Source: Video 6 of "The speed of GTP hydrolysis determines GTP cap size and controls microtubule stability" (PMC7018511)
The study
The authors purify recombinant human tubulin (wildtype, or with the catalytic glutamate 254 of α-tubulin mutated) from insect cells, and film microtubules assembled from it in vitro, with the End Binding family protein EB3 added.

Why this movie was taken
It is the wildtype reference for a companion movie of E254D mutant tubulin under the same conditions. There are no cells. Short GMPCPP-stabilized microtubule seeds are fixed to the glass of a flow chamber, with 5 µM wildtype human tubulin, GTP and 20 nM human mGFP-EB3 in solution at 30°C. Magenta: unlabelled microtubules, seen by interferometric scattering (iSCAT). Green: mGFP-EB3, seen by TIRF fluorescence, showing where EB3 is. The seeds have no colour of their own. Single merged panel. Clock in min:s, from 01:00 to 08:54, frames about 5 s apart (worked out from the clock and frame count). Scale bar 5 µm.

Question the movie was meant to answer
How do wildtype microtubules change in length over time at this tubulin concentration, and where is EB3 as they do?

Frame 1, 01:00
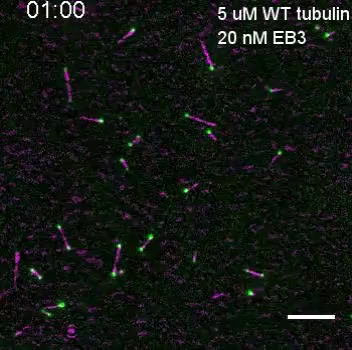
This is microtubule assembly reduced to its essentials: αβ-tubulin, GTP, EB3 and GMPCPP seeds whose lattice barely hydrolyses its nucleotide and so stays stable as a template. GTP-tubulin adds to the seed ends, faster at the plus end. Once a dimer is buried, glutamate 254 of the α-tubulin arriving above it helps hydrolyse the β-tubulin GTP. From other work, the GDP lattice left behind is strained and held together by a cap of not-yet-matured tubulin at the tip; losing the cap triggers catastrophe. EB3 prefers that transitional cap lattice, so it reports where hydrolysis is incomplete. With the catalytic glutamate intact, this run sets the baseline for growth, catastrophe and cap size.

At one minute most microtubules are short, roughly 1 to 3.5 µm including the seed, and many appear to be growing already: EB3 sits as compact spots at their tips and is scarce along the shafts, as expected if the older lattice has hydrolysed its GTP. Several carry EB3 at both ends, often unequally, so both ends probably have caps, the brighter perhaps being the plus end. A few show little or no EB3 and may be bare seeds or shrinking polymers. Seeds are unmarked and this is one time point, so growth itself is still inferred.

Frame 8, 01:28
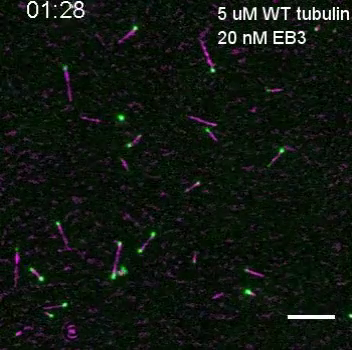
Tubulin is now visibly adding to capped ends, which confirms the growth inferred earlier. Several EB3-marked tips have advanced about 0.3 to 0.4 µm in 28 s, under 1 µm per minute. One short microtubule keeps EB3 at both ends and lengthens from both, from about 1.7 to 2.2 µm, so both its ends are polymerizing, one somewhat faster. EB3 stays as a spot at the moving tip rather than a lengthening trail, as expected if lattice maturation, which ends its preferred binding state, keeps pace with assembly.

Other ends lose EB3 over the last 10 s or so, and some retreat slightly, including the formerly bright end of one of the longer microtubules. These are probably caps lost and short extensions shrinking back toward seeds, though a pause would look similar. Ends behave independently: one microtubule loses EB3 at one end while keeping it at the other, and two at the left gain tip EB3, suggesting growth is starting or resuming there.

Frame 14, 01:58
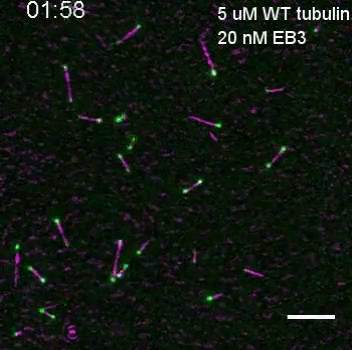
Wildtype microtubules now show dynamic instability clearly. The microtubule noted earlier for growing at both ends keeps EB3 at each tip and lengthens slowly until about 01:48. One tip then loses its EB3 by 01:54 and retreats, taking total length from roughly 2.4 to 1.7 µm within 10 s of the last capped view. That is at least 4 µm per minute, several times faster than growth, and it fits catastrophe: the cap has probably been hydrolysed away or lost, releasing the strained GDP lattice. The opposite end keeps its EB3, so cap loss is local to one tip.

Elsewhere, ends start growing again. One long microtubule that had a bare end regains EB3 there by 01:34 and extends about 0.3 µm, and two short ones acquire EB3 at both ends and lengthen, one from about 1.3 to 1.9 µm. These are probably new extensions on stable seeds, although the seed boundaries are invisible. At lower right, one very short, EB3-bright polymer loses its EB3 around 01:38 and by 01:44 is a faint stub that stays in place. That favours depolymerization back to an attached remnant, probably its seed, over detachment.

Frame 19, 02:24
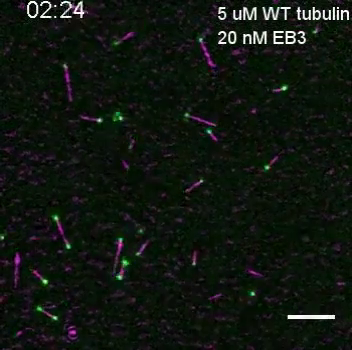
Catastrophe now strikes several ends while others keep polymerizing, so the population cycles rather than lengthening together. One long microtubule near the top carries tip EB3 until 02:18, then loses it and about 1 µm of polymer by 02:24, or roughly 10 µm per minute, a rate expected of an uncapped GDP lattice. Another, previously capped at both ends, loses EB3 from one tip and shortens by about 1 µm while its other cap persists. A third collapses from about 1.8 µm to a bare 1 µm remnant, probably its stable GMPCPP seed.

Two microtubules with EB3 at both ends instead gain about 0.6 to 0.7 µm each over 26 s, at both tips combined. Bare ends also regain EB3, probably as seeds template new growth. In two long microtubules, the bright end loses EB3 while the opposite end gains it, so brightness at one moment is a weaker guide to polarity than I first suggested.

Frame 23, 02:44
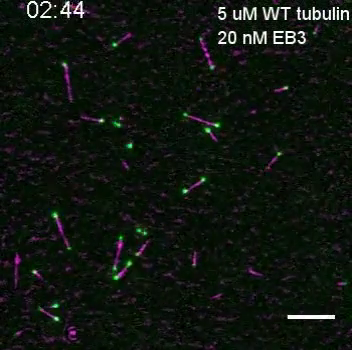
New growth outweighs loss in this interval, as several bare ends rebuild caps. A short microtubule in the middle gains EB3 at its bare end by 02:28, keeps both tips marked and lengthens from about 2.0 to 2.4 µm. The long one above it gains EB3 at its bare end by 02:34 and adds roughly 0.4 µm in total. Both are slow, as before, and EB3 stays confined to the tips.

Catastrophe continues alongside. In the lower left, one tip's EB3 fades by 02:38, and by 02:44 the microtubule has shortened from about 1.75 to 1.1 µm, while its opposite tip has gained EB3. A microtubule to the right also exchanges its capped end, further evidence that each end switches independently.

Several paired EB3 spots change orientation between frames without a clear shaft. They are probably short, doubly capped polymers pivoting on loose tethers, so an isolated EB3 spot that vanishes could mean detachment rather than depolymerization.

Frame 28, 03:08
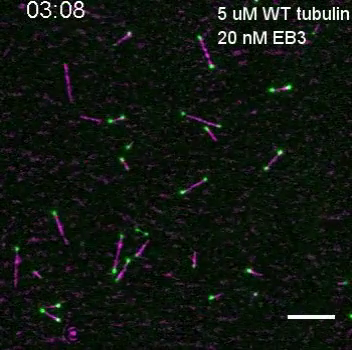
Regrowth from seeds dominates this interval, with at least five bare ends rebuilding EB3-binding caps. A short microtubule at upper right gains EB3 at its second tip by 02:48 and lengthens from about 1.25 to 1.9 µm. The microtubule at the far left gains tip EB3 by 02:54 and extends roughly 0.5 µm. The long one in the middle grows at both ends, from about 3.5 to 4.1 µm, although EB3 at one tip has dimmed sharply by 03:04, so its cap may be shrinking before any visible loss of polymer. At the long middle microtubule and the right-hand one, the bare end starts again within about 0.1 µm of where growth began before, which points to a fixed seed end rather than rescue partway along a shrinking lattice.

Cap loss does not always bring a visible collapse. At upper left, one roughly 4 µm microtubule is bare by 02:58 and stays nearly the same length for 10 s. An exposed GDP lattice would usually have lost over 1 µm, so most of this polymer is probably stable seed. In the lower left, by contrast, a tip loses EB3 and about 0.5 µm by 02:48.

One pair of EB3 spots now shows a faint shaft between them, supporting a short, doubly capped polymer.

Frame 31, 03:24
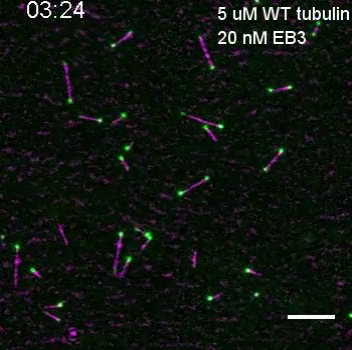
Cap loss precedes polymer loss most clearly at one tip in the lower left. EB3 there is strong at 03:14 and faint by 03:18, when the microtubule has barely shortened. By 03:24 about 1.1 µm is gone, more than 10 µm per minute. The transitional cap lattice probably matured or was lost faster than new dimers replaced it, exposing strained GDP lattice.

Cap decline does not always lead straight to collapse. The long microtubule in the middle keeps its length while its brighter end becomes the dim one and vice versa, so caps can apparently shrink and recover. A long one near the top loses EB3 from its upper end by 03:18 without measurable retreat, perhaps having little extension to lose.

Growth continues slowly elsewhere: two doubly capped microtubules each add about 0.4 µm in total. The bare 4 µm microtubule at upper left regains tip EB3 at nearly unchanged length, supporting the idea that it is mostly stable seed.

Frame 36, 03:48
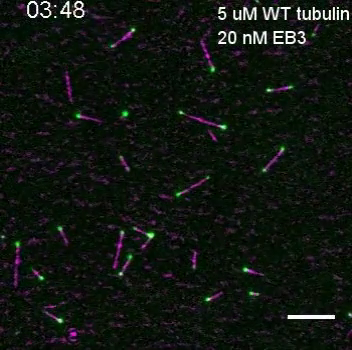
The upper-left microtubule goes through a delayed catastrophe. Its EB3 is gone from both ends by 03:34, the length still holds near 4 µm, and by 03:44 one end has lost about 0.8 µm. It therefore did carry a short GDP extension, which outlasted its detectable cap by several seconds. The remaining 3 µm or so stays put although bare, so most of this polymer still looks like stable seed. A short microtubule beside the long middle one collapses faster: it loses EB3 and about 0.6 µm within 5 s.

Elsewhere, capped ends keep adding tubulin. The long middle microtubule grows from about 4.3 to 4.8 µm, and two other doubly capped ones gain about 0.4 to 0.5 µm each, combining both tips, still near 1 µm per minute.

Two microtubules, one just below the upper-left one and one in the lower left, lose EB3 at one tip and gain it at the other. In the middle, a short polymer disappears between 03:38 and 03:44 with its EB3 still bright just before. Other ends here go from bright cap to collapse within a single 5 s step, so this could be catastrophe back to a seed too short to see, or detachment.

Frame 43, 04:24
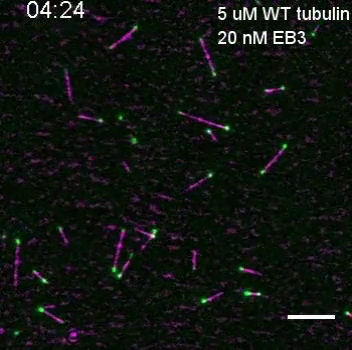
Catastrophe and regrowth continue side by side, and the central microtubule again shows a lag after cap loss. Its lower tip has strong EB3 at 04:04 and is bare by 04:14. It holds most of its length until 04:18, then loses about 0.7 µm by 04:24, around 7 µm per minute or more. The last stabilizing dimers at the tip may outlast detectable EB3. The opposite end keeps its cap throughout. A short neighbour loses EB3 at both ends and shrinks from about 1.7 to 1.0 µm between 04:04 and 04:14, probably back to its seed.

Shrunken ends also regrow. At upper right, one tip loses EB3 and roughly 1 µm by 03:54, all within about 5 s, then is capped again by 04:14. The short polymer beside the long middle microtubule, which collapsed earlier, regains EB3 by 04:24, so its template survived. An EB3 spot also returns by 04:24 where the short central polymer vanished at 03:44, so a tethered seed probably stayed there after all.

Doubly capped microtubules keep adding tubulin at their two tips: the long middle one reaches about 5.3 µm, and another on the right grows from 3.0 to 3.6 µm, still near 1 µm per minute combined.

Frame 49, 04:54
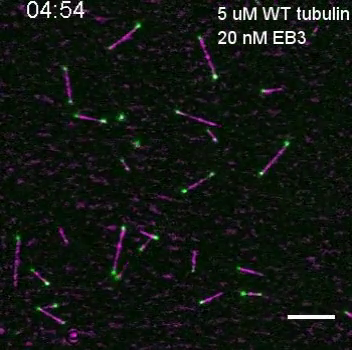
New growth from seeds again outnumbers catastrophes. The central microtubule, whose lower end collapsed just before 04:24, rebuilds a bright EB3 cap there by 04:38, at the point where that end last restarted around 02:28, and lengthens from about 3.3 to 3.5 µm. The upper-left one regains EB3 at both ends and adds roughly 0.3 µm, and a bare short polymer in the middle has both tips marked by 04:48. Both ends can therefore be recapped within seconds to tens of seconds.

The long middle microtubule's run ends: its lower tip is still capped at 04:38, is bare and about 0.8 µm shorter by 04:44, and has lost roughly 1.4 µm by 04:48, more than 8 µm per minute. It then stops where the same end stopped shrinking just before 02:28, so shrinkage has very probably reached the GMPCPP seed. Its other tip keeps growing slowly. In the lower group, two short polymers lose EB3 from their upper tips and most of 1 µm each between 04:44 and 04:48.

Doubly capped microtubules near the top and on the right each gain about 0.5 µm, their EB3 still confined to the tips. At upper right, only one tip stays capped.

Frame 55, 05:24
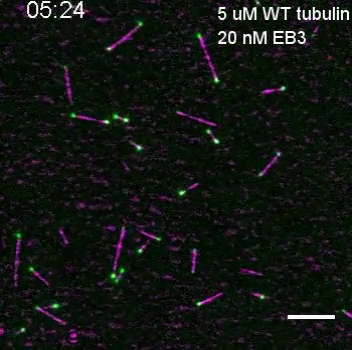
Cap loss on long polymers dominates this interval, and the central microtubule again separates weakening from collapse. EB3 at its upper tip dims from about 04:58 and is faint by 05:08 with length nearly intact; by 05:14 roughly 1.5 µm is gone, about 15 µm per minute. Its lower tip, which collapsed before 04:24, keeps its cap and adds about 0.3 µm, so the opposite ends of one polymer follow separate fates.

The doubly capped microtubule on the right loses EB3 from its upper tip by 05:04, while its lower tip keeps a dimmer cap, and shrinks from about 4.2 to 3.0 µm by 05:08. That upper tip regains EB3 by 05:24 at the same place where it restarted growth at 02:44, so depolymerization most likely stopped at the seed. The long middle one is now almost bare at both ends yet shortens little, again consistent with seed or a pause.

Two doubly capped microtubules toward the top still gain about 0.6 µm each. A hazy EB3 spot nearby resolves into a 1.3 µm polymer capped at both ends, supporting the earlier pivoting interpretation.

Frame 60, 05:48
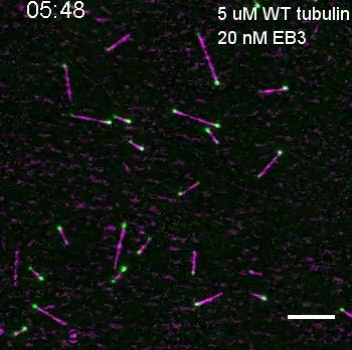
Several long polymers regain growing ends while others undergo catastrophe. The long middle microtubule, nearly bare at both ends at 05:24, binds EB3 at one tip by 05:28 and the other by 05:34, then lengthens from about 4.3 to 4.9 µm. Its lower end restarts within 0.1 µm of where it restarted at 02:34, so shrinkage had stopped at the seed.

Recapping can be very fast. In the lower left, one microtubule drops from about 2.5 to 1.3 µm and has EB3 at both tips by 05:34, so tubulin resumed adding within 10 s, probably at the exposed seed.

Other collapses are abrupt. The top microtubule keeps tip EB3 until 05:28, then loses it and about 1.5 µm by 05:38, roughly 9 µm per minute. The far-left one is brightly capped at 05:24, bare and only slightly shorter at 05:28, and has lost about 1.2 µm by 05:34, so uncapped lattice can come apart within a few seconds of losing visible EB3. A 2 µm polymer in the lower group shrinks to a faint remnant.

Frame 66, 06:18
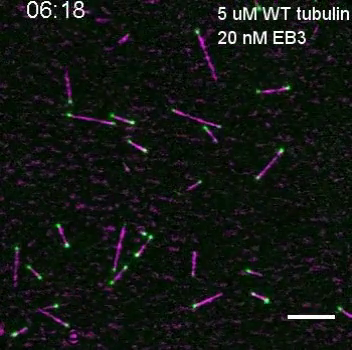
Growth outweighs shrinkage again, but several of the longest wildtype microtubules are losing caps. The long one near the top shows the familiar lag: its lower tip loses EB3 by 06:14 with its length intact, then about 0.7 µm goes by 06:18, more than its capped upper tip gains in the whole interval, about 0.3 µm. A few seconds of shrinkage thus undo more than half a minute of growth at the other end. Toward the upper left, a polymer bare at one end holds near 3 µm while EB3 at its other tip fades until about 05:54, is uncapped but intact at 05:58, then loses about 1.4 µm by 06:04, probably exposing its seed; its opposite end is capped again by 06:04.

Several doubly capped polymers gain 0.5 to 0.7 µm over 30 s across both tips. One at the left gains about 0.8 µm, but EB3 then dims sharply at its right tip without visible retreat, so it may be about to shrink.

In the lower left, one tip loses EB3 and slightly shortens by 06:04, then recaps by 06:14. A longer neighbour loses the EB3 on its left tip after 06:04 and shrinks from there by about 0.8 µm by 06:18, near 5 µm per minute, a slower collapse than most.

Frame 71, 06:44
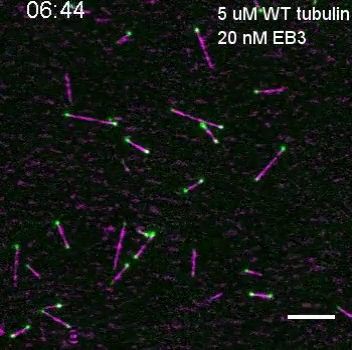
Collapse of individual ends again accompanies steady growth elsewhere. The top microtubule's uncapped lower end loses another 1.2 µm or so by 06:24, near 14 µm per minute, then holds close to where it last restarted at 03:08. Its lattice has probably disassembled to the seed, while the opposite end keeps its cap. Toward the bottom, a 3 µm microtubule repeats the lag: its tip EB3 fades by 06:24 and is gone by 06:28 with most length intact, and over 1 µm has disappeared by 06:34. A doubly capped 2.4 µm polymer at the left loses EB3 from its right tip by 06:34 and collapses to a small remnant by 06:38.

Its longer neighbour, which I thought about to shrink, has a bright right tip again by 06:24 and gains about 0.3 µm, so that dimming was reversible. At least three other doubly capped microtubules each gain 0.4 to 0.5 µm, again about 1 µm per minute combined. A short central polymer regains EB3 at its bare end only by 06:44.

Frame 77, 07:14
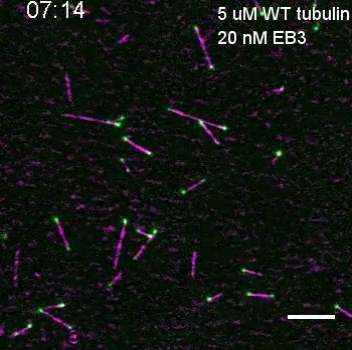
The fastest shrinkage yet happens on the right-hand microtubule. Its upper tip loses EB3 by 06:54 and retreats only modestly before recapping by 07:08. The lower tip still has EB3 at 07:04, is bare by 07:08, and about 2 µm is then lost by 07:14, at least 20 µm per minute. The loss runs to near the capped upper end, so the surviving 1.2 µm probably contains the seed and nearly all the rest was GDP lattice. That lower tip had grown slowly, about 0.4 µm per minute, with a cap in nearly every frame since 01:38, so one end can polymerize for over five minutes before catastrophe.

The upper-right polymer loses its cap by 06:58, then about 1 µm within 5 s; by 07:14 its opposite tip has EB3. In the lower left, a 1.8 µm polymer drops to a speck.

Growth persists elsewhere: the long middle microtubule reaches about 6.2 µm, with its crossing neighbour near 2.9 µm, both capped at each end. The long left one gains about 0.4 µm, all at its right tip, since its left tip is now bare. The top microtubule's collapsed lower end recaps only by 07:14, about 50 s after shrinkage stopped, so restarting growth can be slow.

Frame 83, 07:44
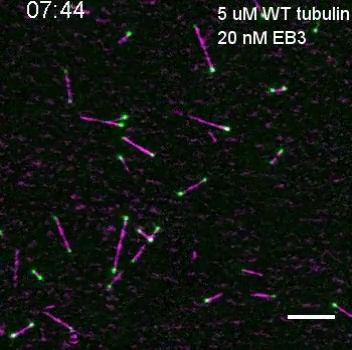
Abrupt catastrophe hits several long microtubules while seeds elsewhere restart growth. The long left one, whose left tip was already bare, loses about 1.7 µm within 5 to 10 s and then holds near 4.2 µm with its other tip still capped, so disassembly probably stopped at the seed. The long middle microtubule loses EB3 at its upper tip around 07:34 and holds its length until 07:38. By 07:44 that end has retreated by about 2 µm, probably GDP lattice disassembling. Its crossing neighbour loses its upper cap by 07:24, lags, then drops to 1.2 µm by 07:34. A polymer lower down, about 2.5 µm long, has the longest lag: its lower, growing tip has had little or no EB3 for over a minute, yet it keeps its length until 07:28, then thins and collapses from that end to under 1 µm by 07:38, although its other end binds EB3 just before.

The lower-left speck left by the earlier collapse regains EB3 by 07:34 and reaches about 1.2 µm, capped at both ends, evidence that its seed survived. The right-hand remnant likewise regrows to 1.7 µm, and two doubly capped microtubules gain about 0.5 to 0.6 µm each.

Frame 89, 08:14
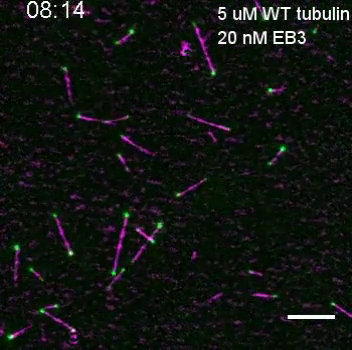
Growth from both tips again runs alongside sudden cap loss. The long left microtubule, whose left end collapsed before 07:44, has EB3 back on that end by about 07:58. Its right tip, brightly capped until 08:04, is bare by 08:08 and has retreated toward the crossing by 08:14, losing at least 1 µm, probably GDP lattice. The polymer just below keeps tip EB3 until 08:04, loses it by 08:08 and thins along its outer half by 08:14, probably entering catastrophe after the same short lag.

The faint stretch beyond the long middle microtubule's upper end stays put throughout, so it is probably background and not polymer. The remaining 4.7 µm holds.

The top and left-hand doubly capped microtubules gain about 0.6 to 0.7 µm each, a little over 1 µm per minute combined. The central one gains only about 0.2 to 0.3 µm, all at its lower tip, as its upper tip dims and stalls. The far-left bare end builds a strong cap by 08:04, and a bare polymer at lower left gains EB3 from 07:54 and lengthens, so templates keep restarting growth.

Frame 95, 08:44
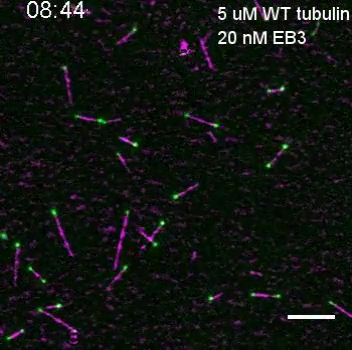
Several of the longest polymers lose their caps and collapse, while the exposed templates quickly restart growth. The top microtubule loses lower-tip EB3 by 08:24 and drops from about 5.6 to 3.6 µm, mostly from its upper end. The polymer just below the long left one completes the catastrophe suggested at 08:14, falling from about 4 to 1.8 µm, yet its outer tip is capped again by 08:34. The long middle microtubule loses about 1.2 µm from its lower end, then has EB3 at both ends by 08:44. This is at least the third time that end has shrunk to the same point and restarted there, strong evidence that the point is the seed end. In the lower group, the crossing polymer repeats the lag: its lower tip is bare at 08:34 with the shaft present, and over 2 µm is nearly gone by 08:44.

Growth near 1 µm per minute continues elsewhere: the right-hand microtubule gains about 0.6 µm. One lower-left microtubule adds about 0.5 to 0.7 µm although its lower tip dims to bare, so weak EB3 need not mean immediate shrinkage.

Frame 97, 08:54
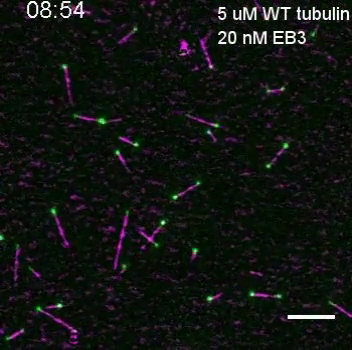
Dynamic instability is still running at the end of the record, and one collapse completes a sequence left open at 08:44. The lower-left microtubule whose lower tip had gone bare keeps its 5 µm until 08:48, then loses about 1 µm there by 08:54, at least 10 µm per minute, while its upper cap persists. Dimming was therefore an early sign of catastrophe after all. A short neighbour loses EB3 at one tip by 08:48 and about 0.6 µm by 08:54. Another polymer shrinks from 2.9 to under 1 µm toward its still EB3-marked end.

At least three bare ends regain EB3, and the far-left tip dims with its length intact.

Overall, wildtype ends grow at roughly 0.4 to 0.6 µm per minute and shorten at least some twenty times faster. In nearly half of the collapses that can be timed, the end stays intact for one or more 5 s frames after losing visible EB3. Shrinkage repeatedly stops at the same point on a given polymer, where growth restarts, so the seed is what survives. EB3 stays at tips, probably because intact glutamate 254 hydrolyses GTP soon after assembly. Testing that needs the E254D movie.

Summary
Αβ-tubulin adds to GMPCPP seeds, and the young lattice at each growing tip binds EB3. From other work, GTP hydrolysis then leaves a strained GDP lattice that disassembles once its protective cap is lost. Here, microtubules of about 1 to 3.5 µm at 01:00 grew slowly, many with EB3 at both ends. By 01:58 ends were switching independently between growth and catastrophe, and this continued to 08:54 with no lasting steady length.

Growth at many ends repeatedly restarted from the same point, within about 0.1 µm (the long middle microtubule's lower end at 02:34, 05:34 and 08:34). These points are probably seed ends, so most regrowth here is new growth from seeds rather than rescue of shrinking lattice. The right-hand microtubule shows both fates: its lower end grew with few breaks from 01:38 to 07:04, then lost over 2 µm by 07:14, while its upper end collapsed and restarted three times. It was back near 3 µm, doubly capped, at 08:54.

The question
The movie answers the question clearly for the overall pattern, and partly for causes. Doubly capped microtubules gain about 1 µm per minute across both tips, typically 0.6 at the faster end and 0.4 at the slower. Shrinkage is mostly 5 to 20 µm per minute, and often a lower limit because a collapse fits within one 5 s step. EB3 marks growing tips and is scarce along shafts (03:08, 04:54, 08:54). It is usually absent from shrinking ends (07:08 to 07:14), although dimming is sometimes reversible. Unmarked seeds and uncertain polarity limit finer measurement. In the companion E254D movie at the same tubulin and EB3 concentrations, polymers become far longer, over 10 µm, with larger EB3 zones at their tips. That contrast supports, without alone proving, that prompt hydrolysis through glutamate 254 keeps wildtype caps small and polymers short.

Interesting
1. Cap loss precedes collapse by one or more 5 s frames in nearly half of the collapses that could be timed; in the rest both fall within one step. A few stabilizing dimers may outlast detectable EB3. In washout experiments, fast shrinkage began when EB-site density had fallen to about 20% of its maximum [PMC4829414], so EB3 could simply drop below detection first. Faster imaging with brighter EB3 would test this.

2. Regrowth delay varies from under 10 s (lower left, by 05:34) to about 50 s (top microtubule, 07:14). Seed-end structure or plus/minus identity may govern nucleation. The variation is clear, the explanation a guess. Polarity-marked seeds and a tubulin titration would test it.

3. The slower end of a microtubule tends to be the more durable. The upper end of the long microtubule in the lower group adds about 3.6 µm at 0.45 µm per minute with no collapse seen, while its faster lower end repeatedly resets. The slower ends are probably minus ends: in other work these grow about half as fast, and plus ends undergo catastrophe more often [PMC10945504]. Confidence is moderate, because speed alone assigns polarity and some ends differ little. Polarity-marked seeds would settle it.

